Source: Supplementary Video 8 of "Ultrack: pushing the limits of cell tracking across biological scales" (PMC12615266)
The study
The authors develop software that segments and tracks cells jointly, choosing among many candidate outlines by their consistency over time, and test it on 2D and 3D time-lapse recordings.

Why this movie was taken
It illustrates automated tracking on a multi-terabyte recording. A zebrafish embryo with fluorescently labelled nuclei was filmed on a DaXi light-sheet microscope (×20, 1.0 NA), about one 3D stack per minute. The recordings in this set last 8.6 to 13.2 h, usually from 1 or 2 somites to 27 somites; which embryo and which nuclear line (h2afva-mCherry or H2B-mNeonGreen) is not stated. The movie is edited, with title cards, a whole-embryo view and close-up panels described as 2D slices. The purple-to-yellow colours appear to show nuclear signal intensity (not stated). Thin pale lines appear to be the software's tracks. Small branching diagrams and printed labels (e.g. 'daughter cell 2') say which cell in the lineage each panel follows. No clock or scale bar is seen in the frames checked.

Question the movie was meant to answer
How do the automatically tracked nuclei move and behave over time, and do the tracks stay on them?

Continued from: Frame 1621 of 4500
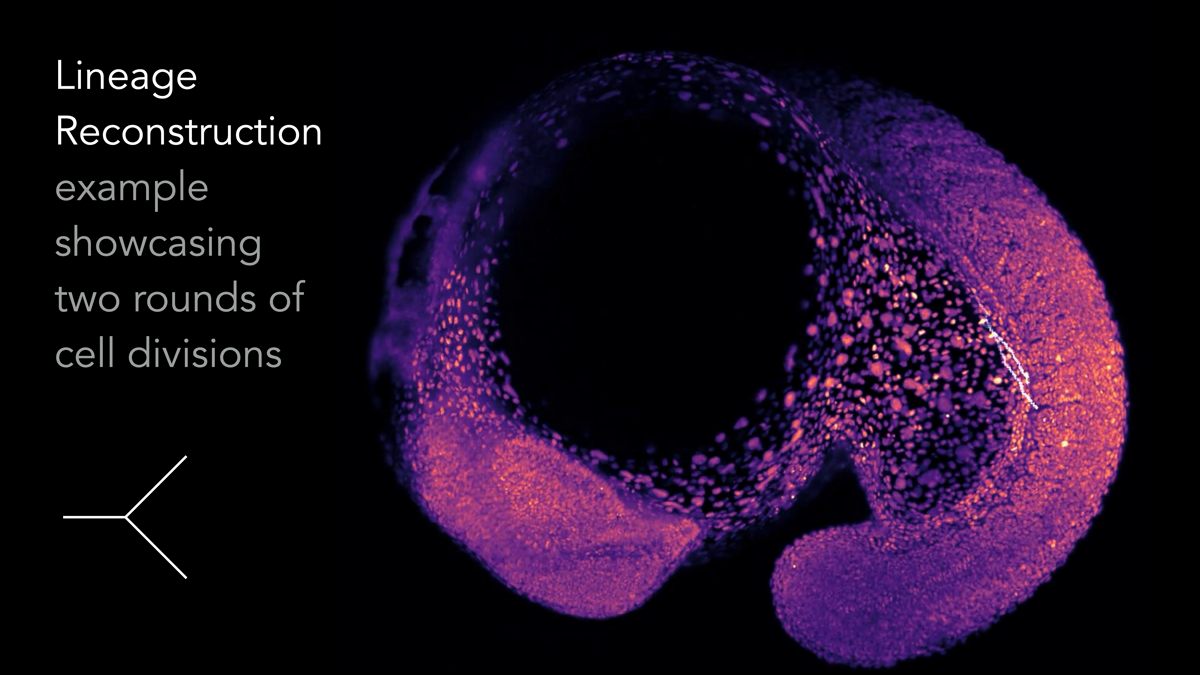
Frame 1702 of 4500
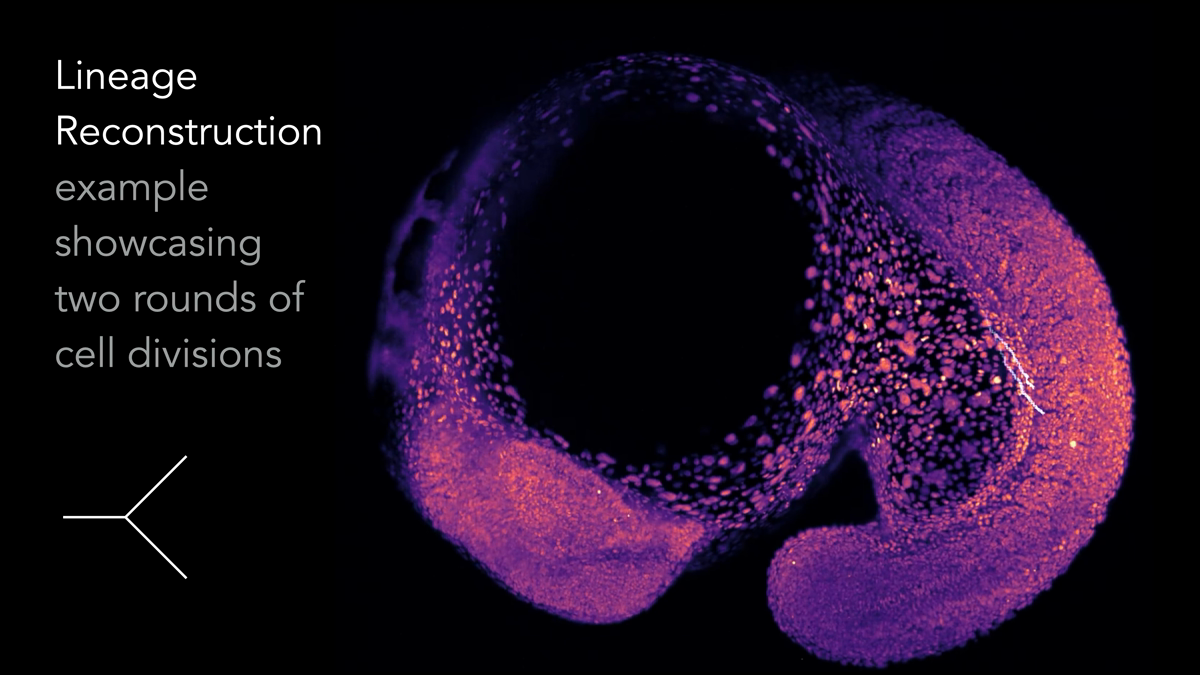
The trunk keeps growing outward and the tail keeps curling toward the head, slowly and steadily, with no abrupt event. The notch deepens slightly and the yolk neck beside it narrows a little, continuing the constriction that frees the tail.

The trunk flank is moving relative to the yolk. An intensely labelled nucleus within the flank shifts steadily outward with its neighbours, while another at the yolk's margin hardly moves. Simple drift of the whole embryo would carry both together, so trunk growth or bending away from the yolk fits better, although a slow roll could also move layers at different depths unequally. Both nuclei stay compact without splitting, which further weakens mitosis as their explanation.

The two daughters move outward and slightly tailward at about the flank's pace, and their separation barely changes. Probably they are being carried with the tissue rather than crawling through it. Neither branches, so the second round of division has still not occurred.

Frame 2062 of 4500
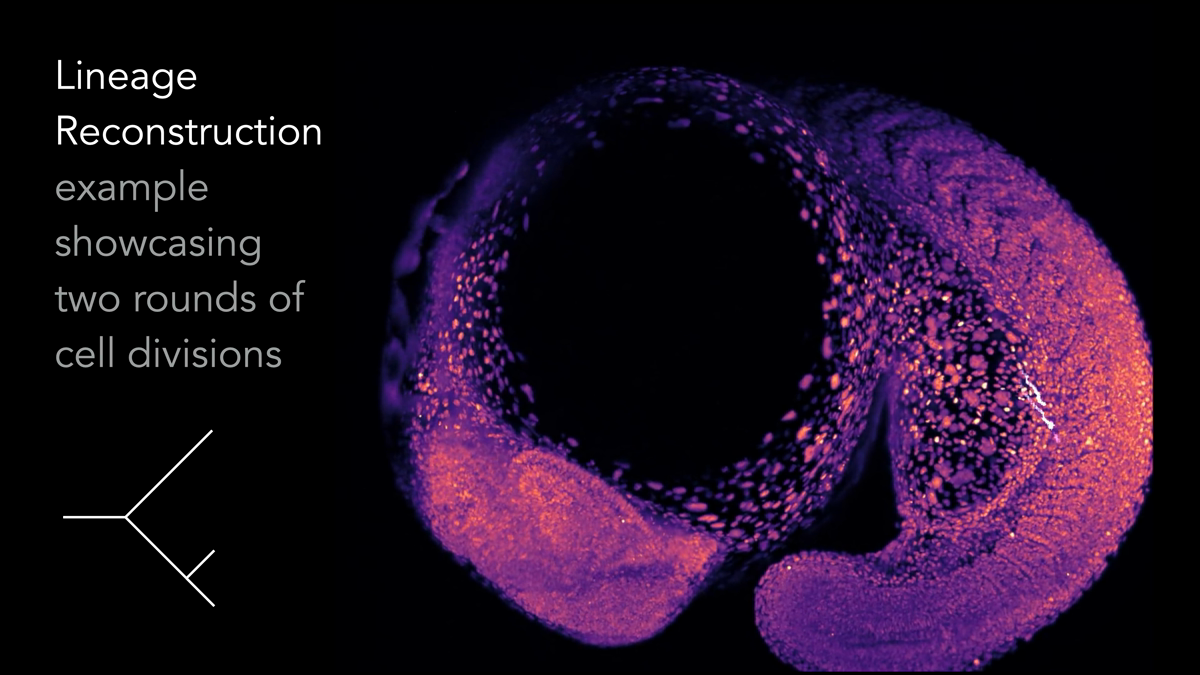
One daughter has now divided while its sister has not: the lineage diagram gains a fork on one branch only, and the other stays unbranched to the end. Sister cell cycles have therefore drifted apart, as happens when cycle length varies after early cleavage. The diagram forks about midway through the interval, but the paths part only near its end: the leading, tailward daughter's path thickens at its tip, then a faint new stretch appears farther tailward. One granddaughter probably runs about three nuclear widths ahead while the other stays near the fork. Separating chromosomes are not resolved, so this division rests on the tracking.

Around them, segmentation matures. Furrows sharpen in the tailward flank, while those farther from the tail become bent, consistent with older somites turning into chevrons. The notch climbs and narrows as the yolk behind it slims, supporting yolk extension formation. The optic primordium's boundary also sharpens.

The intensely labelled flank nucleus becomes curved and irregular, then dims without splitting in two. Beside the yolk, bright chromatin near the tracked paths appears to break into several unequal pieces. Both fit dying nuclei being cleared, although nuclei crossing the imaged depth could contribute.

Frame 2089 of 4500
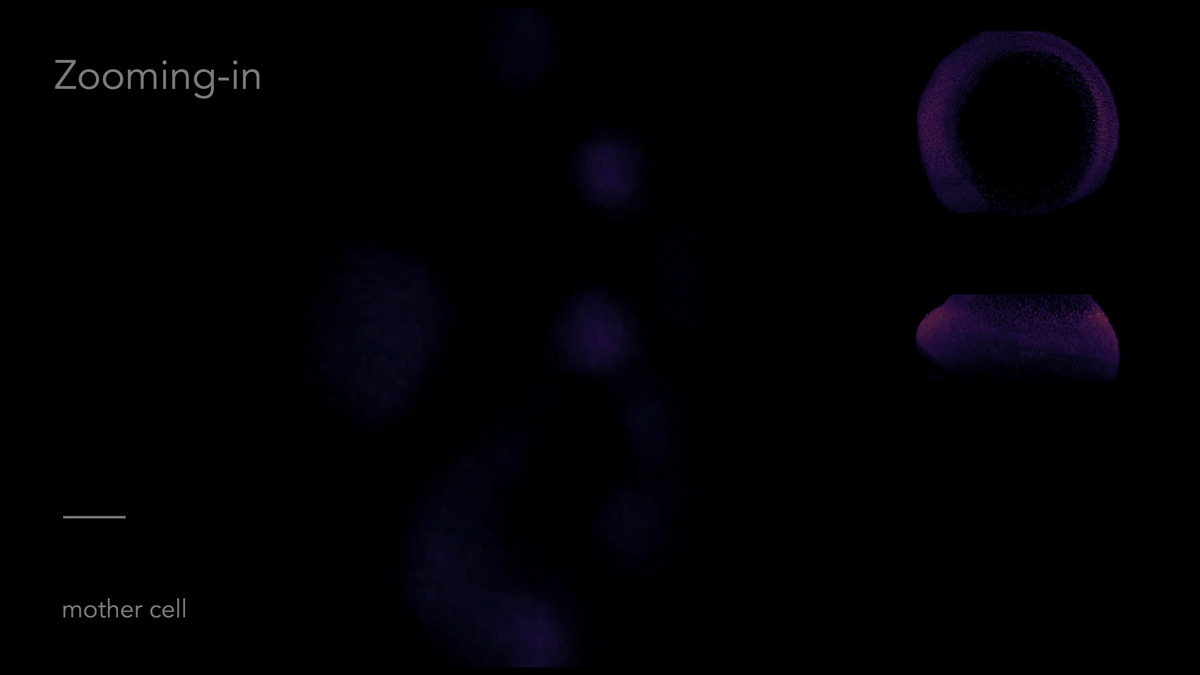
The embryo has not reversed its development: the movie returns to the early stage, when the axis is still a smooth band around the yolk and the tracked mother cell is undivided. The compact, rounded nucleus near the middle of the enlarged slice is probably hers, though no track marks it yet. Its even outline gives no sign of chromosome condensation, but the fade-in is too dim to judge cell-cycle phase.

Her neighbours are sparse and very unequal in size. Another compact nucleus lies nearby, while a dim nucleus beside her is about twice as wide and a larger curved body lies below. This mixture supports the earlier suggestion of enlarged yolk syncytial or surface-epithelium nuclei near embryonic cells, although the curved body could be several merged in one blurred slice.

The side view refines an earlier explanation: the imaged volume appears to cut flat across the embryo, so the dark centre may partly reflect missing cover over the yolk, not only its nucleus-free interior.

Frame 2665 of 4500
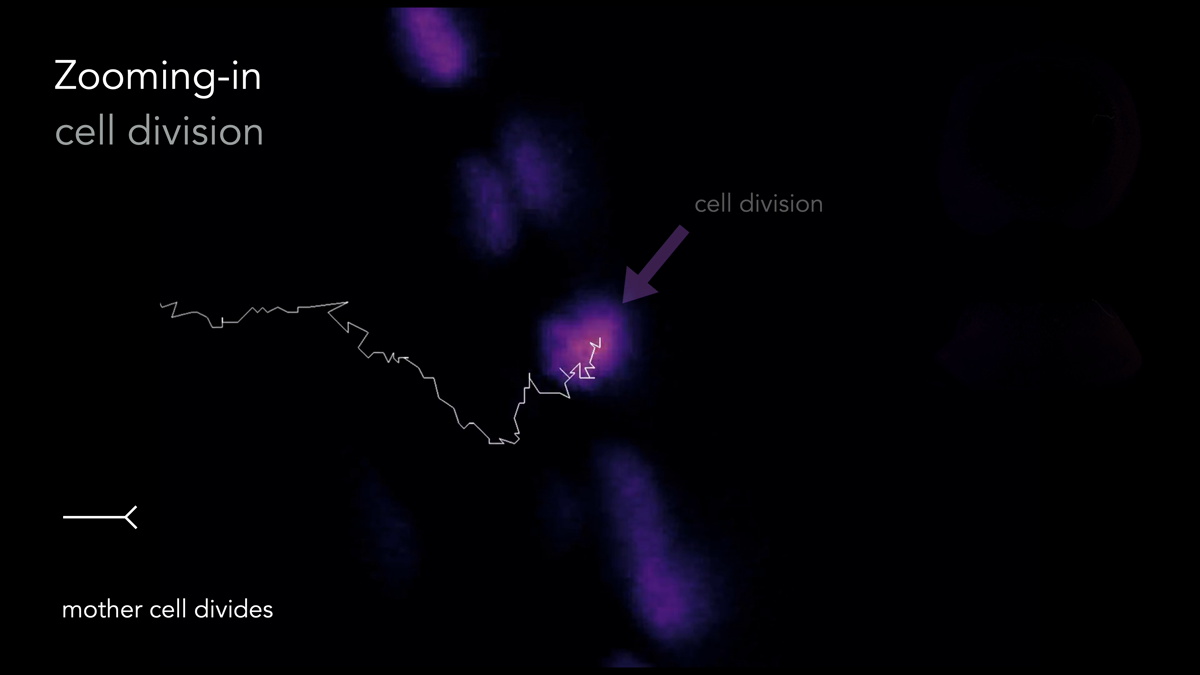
The mother cell moves into a single-file row of embryonic nuclei and then divides. Her nucleus starts rounded among unequal neighbours, stretches into a narrow oval roughly parallel to the row, then rounds up and brightens. Just before the fork her chromatin narrows into an intensely labelled bar lying across the row, then turns uneven as the lineage diagram forks. This fits chromosomes gathering on a metaphase plate, so the first division no longer rests on the tracking alone. Two separate chromatin masses are still not resolved: the daughters probably overlap or lie partly outside this slice. The earlier, gradual brightening is shared with neighbours, so it more likely reflects histone accumulation or better exposure than mitosis.

The row is probably a thin sheet cut edge-on. It borders space without nuclei on its outer side, and in the side view her path runs down the embryo's outer slope, so she lies at or near the surface. Large, dim nuclei on her yolk side pass out of the neighbourhood, and another appears there later before fading. This fits enlarged yolk-layer nuclei lying beneath a sheet that slides past them. The nuclear elongation may reflect stretching or confinement within the sheet.

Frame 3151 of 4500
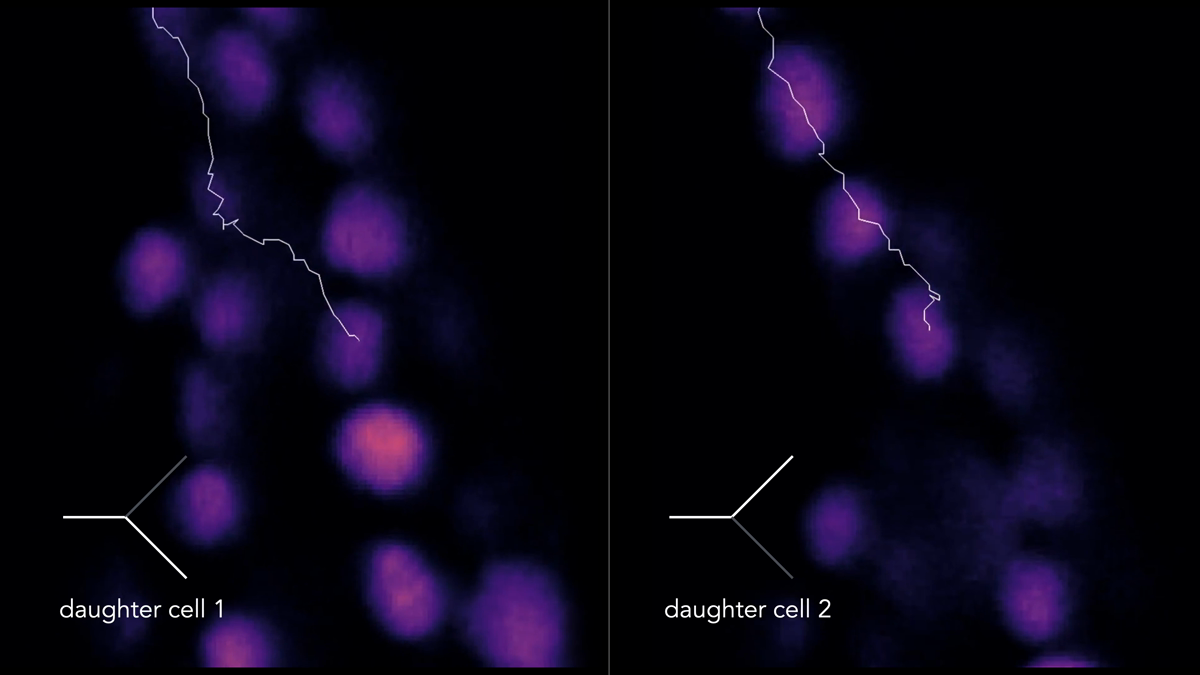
The daughters leave mitosis and rebuild interphase nuclei. In the first slices the chromatin is still broad and lobed. Each track then sits on a compact, intensely labelled mass, smaller than the nuclei nearby, which enlarges, dims and becomes a smooth oval. That is expected when separated chromosome sets decondense and nuclear envelopes re-form. Daughter 2's slice initially shows the mother's neighbours, whereas daughter 1's shows a different set. The sisters therefore probably separated partly in depth, which would explain why their split was not resolved in the mother's slice.

Each track then stays on a single nucleus, and both paths run in broadly the same direction, consistent with shared tissue flow. Their surroundings diverge, though: daughter 1's becomes crowded with several rows of nuclei, while daughter 2 stays in a sparser file. Neighbours change repeatedly, through cell rearrangement or nuclei crossing the slice. A large, rounded, intensely labelled nucleus beside daughter 1 may be approaching mitosis, but neither it nor either daughter visibly divides.

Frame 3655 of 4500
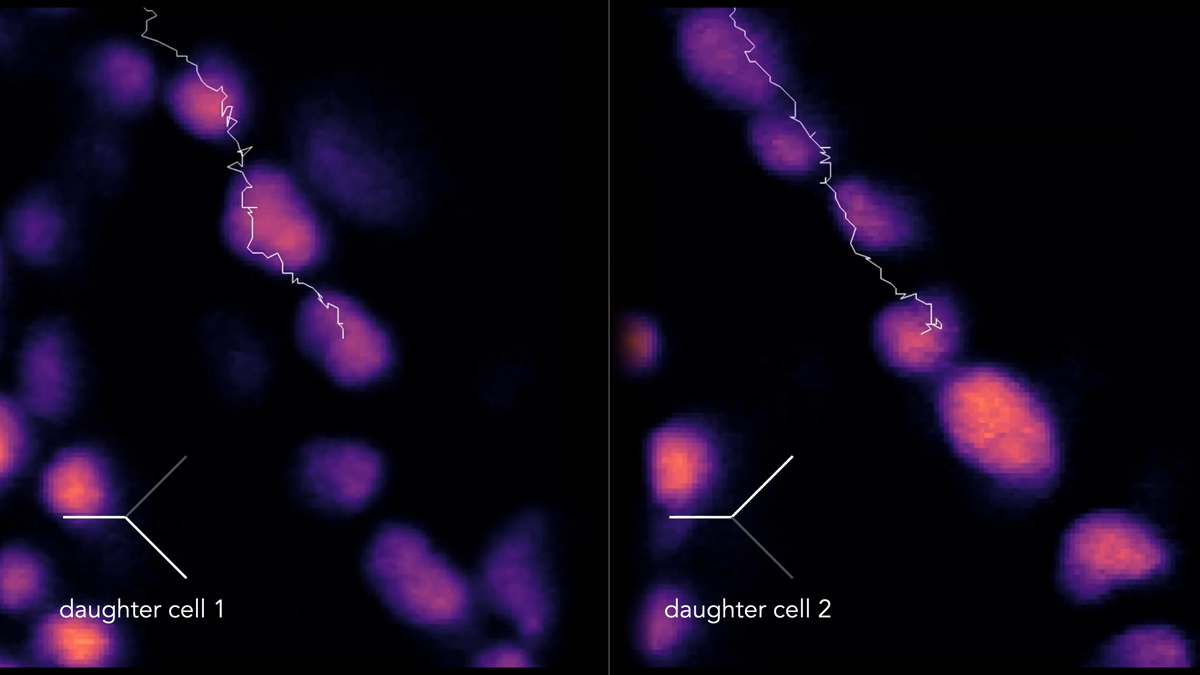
Both daughters remain in interphase while the tissue around them settles into orderly files. Their nuclei stay single and mostly smooth, and neither lineage branch forks again. Daughter 1 changes from rounded to oval. Daughter 2 flattens, then becomes rounder and brighter, which could reflect changing confinement, nuclear rotation or early preparation for mitosis. Neighbours brighten too, so histone accumulation or better exposure explains the signal at least as well.

Both paths keep extending in broadly the same direction, consistent with sustained tissue transport, and the tracks stay on their nuclei despite close contacts. A nucleus about twice daughter 1's width emerges beside her, grows brighter, then fades and separates from her file. It lies on the outer side of the file, next to space without nuclei, so an enlarged surface-epithelium nucleus sliding past fits better than a yolk nucleus. A smaller nucleus overlaps it midway.

The earlier contrast in crowding was temporary: daughter 1 now also lies in a sparse single file. Other nuclei lie only on its inner, yolk-facing side, so the file is probably an outer sheet cut edge-on.

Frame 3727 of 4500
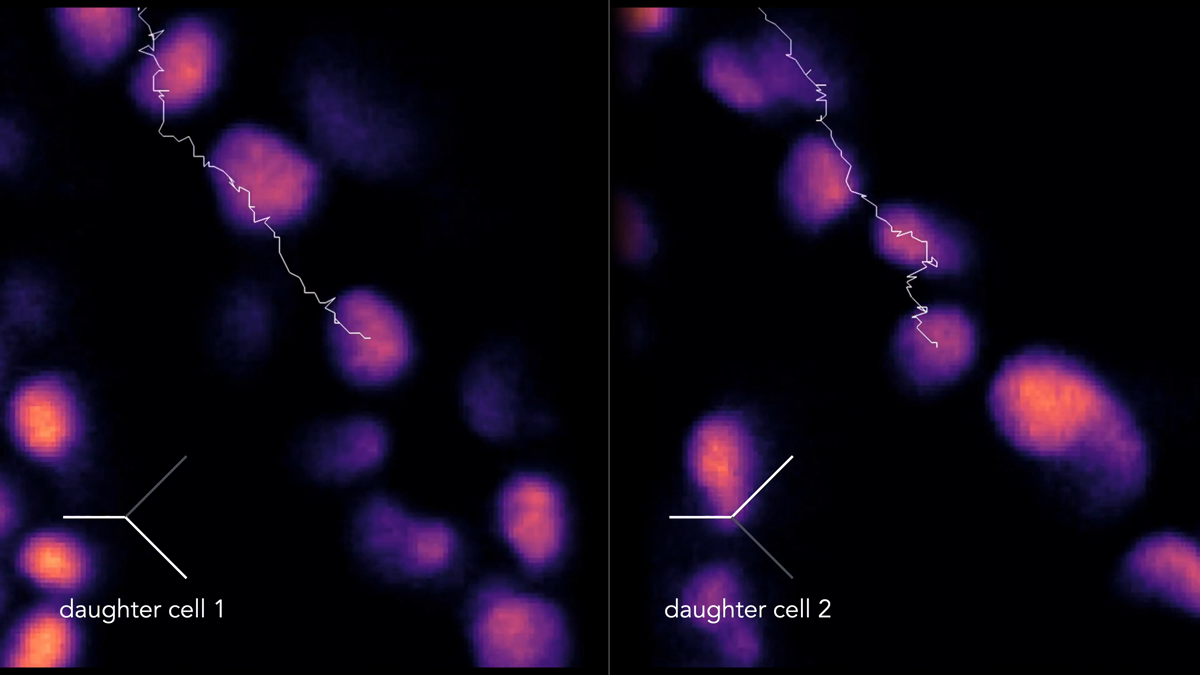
Both daughters remain in interphase and keep moving with their files. Each track stays on a single nucleus, neither nucleus condenses, and neither lineage branch forks. Spacing within the files is loosening unevenly: daughter 1 draws away from the nucleus behind her, while daughter 2 loses close contact with the large nucleus ahead. Daughter 2's path also bends briefly away from her file's line as her nucleus goes from round to oval and back. Stretching of the sheet and local jostling could explain this, though nuclei shifting in depth would also change the apparent gaps and outlines.

The large nucleus ahead of daughter 2 lengthens gradually and then resolves into a bright rounded body with a dim crescent. Without condensation first, this looks more like two overlapping nuclei at different depths than division.

A neighbour of daughter 1 is a better mitotic candidate: it becomes dim and patchy, then a bent, intensely labelled bar, then a broader oval that is still brighter than before. That sequence fits chromosomes condensing onto a plate that is seen edge-on and then tilted. No second chromatin mass is seen yet, and different nuclei may be crossing the slice.

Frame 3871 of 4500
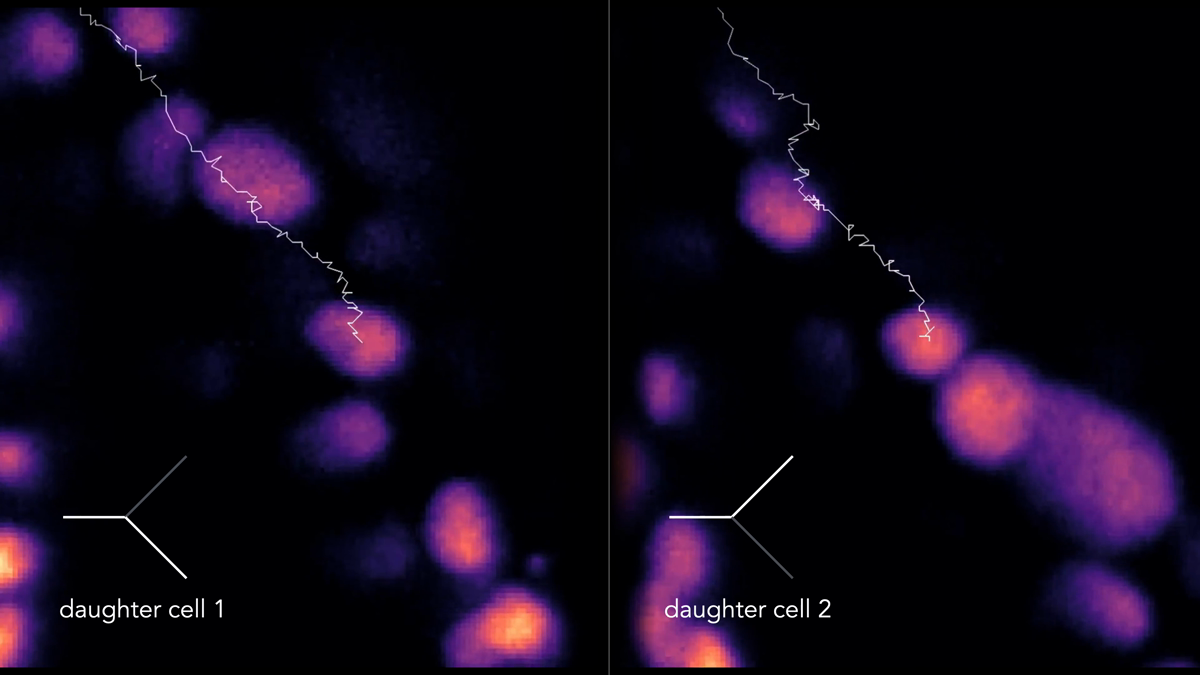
Both daughters remain in interphase and travel on with their files; each track stays on one nucleus and neither lineage branch forks. Daughter 2's neighbourhood has changed most. The small nucleus close behind her dims away, while the large one ahead comes into contact, reversing the loosening noted earlier. Her nucleus turns rounder and brighter, which could mean early preparation for mitosis, but its neighbours' uneven brightening makes a shift in imaged depth just as plausible.

The dim crescent ahead of her opens into a separate, broad oval nucleus beside the rounder bright one. Its gradual emergence without condensation strengthens the overlap explanation. It may be an enlarged surface or yolk-layer nucleus sliding past.

Near daughter 1, the neighbour that had formed a bright bar very probably finishes mitosis. Its oval contracts into a smaller, very bright, angular mass, while a dim sliver appears a short distance to its outer side. The compact mass then swells into a smooth, dimmer oval in almost the same place. One sister set decondensing in this slice, with the other mostly at another depth, would look like this. The second mass is never fully in view, so the split itself is inferred.

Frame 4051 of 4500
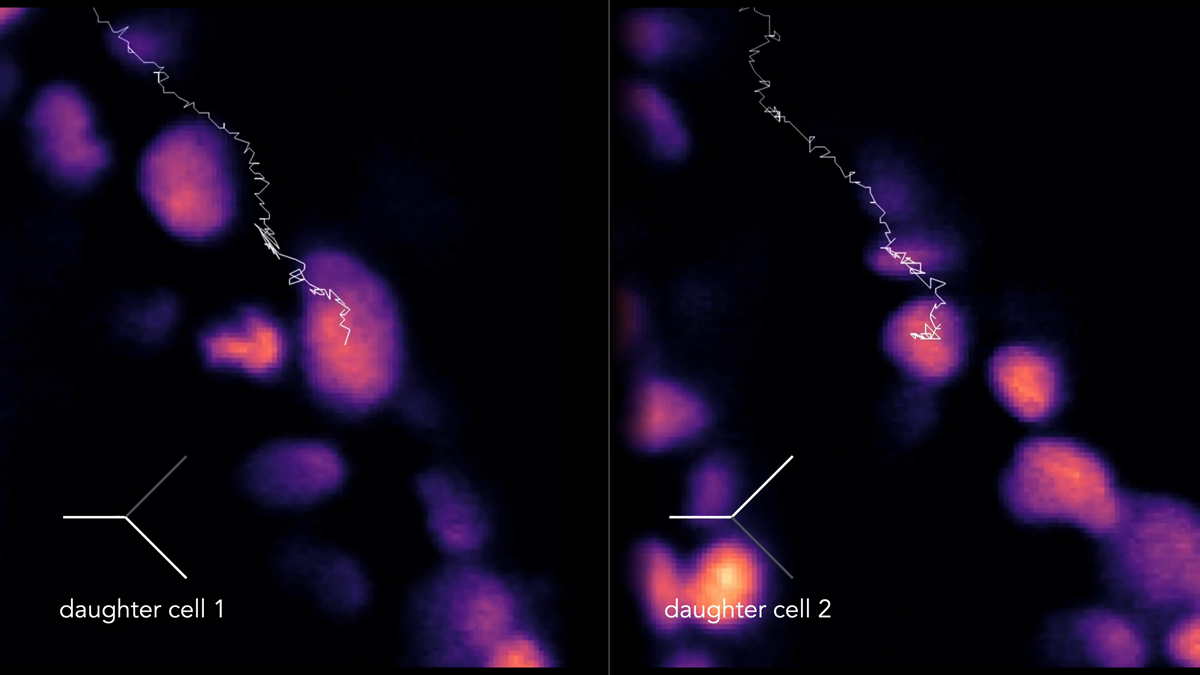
Both daughters still show no second division, but daughter 1's identity becomes less certain. Her compact oval nucleus brightens, gains a dim cap, appears as a bright crescent inside a broader body, and ends as a smooth oval roughly twice its earlier size. Nuclei can swell before mitosis, but the patchy intermediate forms fit better with an enlarged surface or yolk-layer nucleus overlapping hers. Her path also turns unusually jagged here, so the track may have passed to that neighbour.

The nucleus beside her goes from bean-shaped to dim, then rounder, and finally small, intensely labelled and lobed. That fits chromosomes condensing for mitosis, though a dying nucleus could look alike. If the track has switched, this could even be daughter 1 herself.

Daughter 2 keeps a single, mostly smooth nucleus. The rounding and brightening noted earlier do not progress to condensation, which weakens imminent mitosis. Behind her, a neighbour flattens into a thin bar, perhaps a chromosome plate seen edge-on, but it also dims, so it may simply be leaving the slice.

